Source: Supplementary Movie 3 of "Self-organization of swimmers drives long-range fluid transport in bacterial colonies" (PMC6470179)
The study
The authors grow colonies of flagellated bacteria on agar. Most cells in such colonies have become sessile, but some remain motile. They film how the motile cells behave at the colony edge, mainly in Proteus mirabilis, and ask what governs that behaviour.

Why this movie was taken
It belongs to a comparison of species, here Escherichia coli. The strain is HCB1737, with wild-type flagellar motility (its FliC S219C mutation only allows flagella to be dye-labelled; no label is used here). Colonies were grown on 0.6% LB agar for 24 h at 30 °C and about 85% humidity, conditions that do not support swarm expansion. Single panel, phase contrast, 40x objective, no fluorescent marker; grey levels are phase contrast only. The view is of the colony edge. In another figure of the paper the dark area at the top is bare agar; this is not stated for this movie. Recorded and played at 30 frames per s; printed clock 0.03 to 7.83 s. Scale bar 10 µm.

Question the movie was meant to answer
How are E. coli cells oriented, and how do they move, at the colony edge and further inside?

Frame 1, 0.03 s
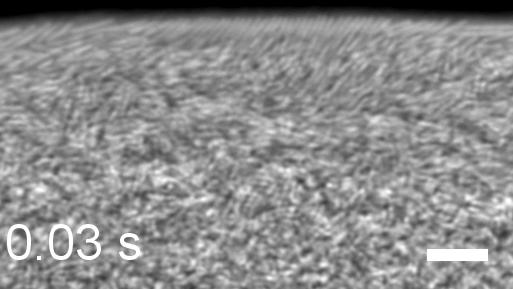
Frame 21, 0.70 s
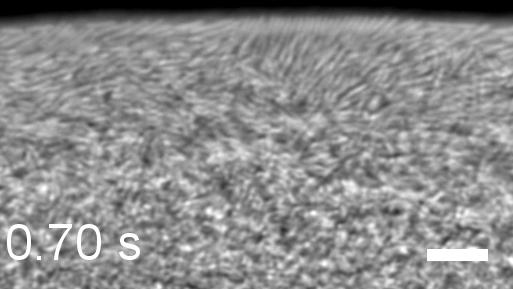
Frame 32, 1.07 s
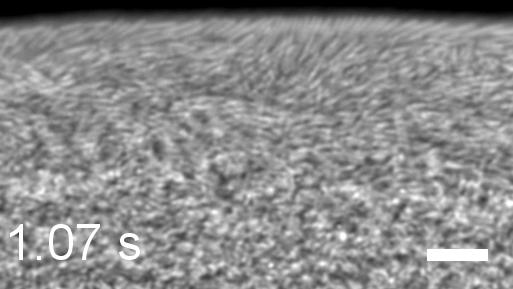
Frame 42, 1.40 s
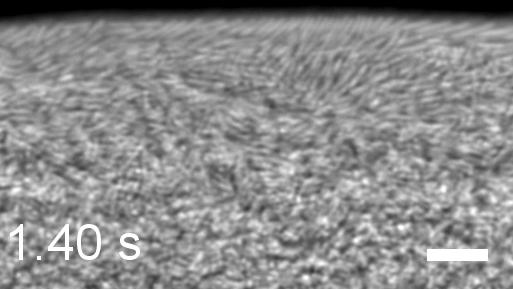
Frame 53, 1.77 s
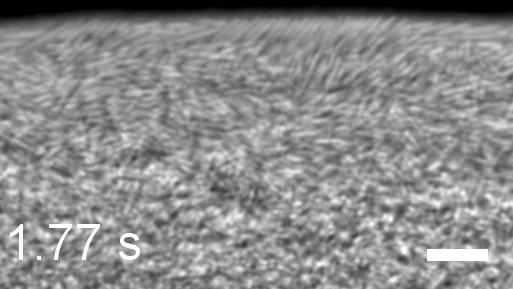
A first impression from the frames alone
One-way edge current with a shared forward lean, lasting the whole movie without swarm expansion. Seen: outermost rods stream clockwise as displayed at about 20-40 µm/s for 7.8 s, outer ends leaning forward, while the boundary stays put; the current fades within about 10 µm. Known: division takes tens of minutes and Brownian motion has no direction, so neither can do this. Inference: flagellar thrust drives it, and flagellar chirality or symmetry breaking by neighbours sets its direction. Ordinary colonies of a run-and-tumble species might thus transport cells and fluid around their rim.

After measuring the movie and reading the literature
Bacteria circle clockwise around a resting colony's rim
At the one E. coli colony edge filmed here, closely packed cells in the outermost 7-8 micrometres stream one way, clockwise as displayed, at about 10-40 micrometres per second; this is the source paper's main result, and the paper plots it for E. coli.

What cannot be tested here comes first: no movie shows a non-motile mutant or a second E. coli colony edge, so the cause of the motion in this colony is inferred. The motion itself is seen.

The colony boundary stays within a third of a pixel for 7.8 s, and layers 27-31 um inside show no net shift (31 of 72 blocks positive). In the outer rim the texture moves rightward, clockwise as displayed, in 234 of 234 frame pairs and 72 of 72 blocks; rods lean forward in 71 of 72. Speed averages about 26 um/s and is near zero by 10-12 um. Shuffling frames removes the correlation.

The reader needs three corrections. The current is 7-8 um wide, not 3-4. Further in there may be a weak opposite drift, but it shrinks when measured over two frames. And speed is uneven: one stretch about 15 um long moves at 11 um/s between stretches at 30-40, confirmed at three time lags.

The current repeats in 3 of 3 other dense wild-type movies: P. mirabilis colony (68/68 blocks), P. mirabilis drop (52/52) and B. subtilis (80/84). It is absent in 1 of 1 smooth-swimming B. subtilis movie (27/72). Forward lean is clear in both P. mirabilis movies but weak in B. subtilis (60/84).

The explanation is the paper's own: flagellar thrust, with chirality near the agar setting direction and crowding creating order. The authors report the clockwise outer ring in more than 100 P. mirabilis colonies, extend it to E. coli with this movie and plot the E. coli profile. Their evidence on mechanism comes from single-cell turning (mostly P. mirabilis, also E. coli), a density threshold and light deactivation, the last two only in P. mirabilis. Single cells turn counterclockwise at large collision angles, so chirality gives a bias that crowding must complete. The mutant movie is not a clean test of thrust, because the authors attribute its disorder to jamming. The reader's idea of transport around the rim is also in print for P. mirabilis, with inner-ring fluid running against the rim cells.

The slow, steep band is not mentioned in the passages I read. Lean and speed are anticorrelated along this edge (rho -0.80), but weakly in the P. mirabilis and B. subtilis colonies (-0.35, -0.24), with a modest match only in the drop (-0.53). It remains a single case that a partly stuck cluster or denser crowd could explain.

The finding is confirmed and is the headline of its source paper.

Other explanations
1) Spontaneous symmetry breaking by neighbours, direction random: crowding is needed, but 4 of 4 wild-type dense movies share one sense (chance 1 in 8 that four agree, so weak alone) and the paper's >100 P. mirabilis colonies all agree. As sole cause of direction ~5%; not tested across E. coli colonies. 2) Passive bulk flow (evaporation, Marangoni) carrying cells: no reason for fixed handedness; in P. mirabilis the inner-ring fluid runs the opposite way. The smooth-swimming rim (27/72 blocks clockwise) is consistent but is another species, possibly jammed. ~4%. 3) Drift, aliasing or compression: excluded by the still deep layer, shuffled frames and agreement at three lags in the slow zone. <1%. 4) For the slow band only: local edge shape - edge residuals are within 0.17 um in all nine blocks with no distinct feature there; or a partly stuck cluster or denser crowd, which I cannot separate.

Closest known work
PMC6470179 (opened; the source paper): same species, strain, movie, current, direction, width; the lean is stated for P. mirabilis. Left as new: only the uneven speed along this one edge. PMC4613199 (opened by keyword): bead flow in the film of B. subtilis swarms; the passages found report vorticity, not a one-way rim current of cells. PMC7326100 (not opened; abstract only): jamming and reversals in E. coli swarms. From memory, not tested: clockwise fluid streams at E. coli swarm edges; edge flows in swarming colonies.

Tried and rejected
Stage drift, repeated frames, shuffled-frame control and aliasing in the slow zone. In the fast right stretch lag 1 underestimates (33.5 against 41.7 um/s at lag 3). Structure-tensor lean in the other movies without halo removal (0-4 deg) was discarded and redone. The 0-um layers in B. subtilis wild type (0.8 um/s) and mutant (81.6 um/s, r 0.09) lie in the halo and are not cell speeds. Inner reversal in other movies: seen only as low-correlation values in B. subtilis (r 0.07) and below 1.6 um/s elsewhere, so not counted as a repeat. Slow-band generality tested and not supported in 2 of 3 movies. Seven literature searches found no closer paper than the source.

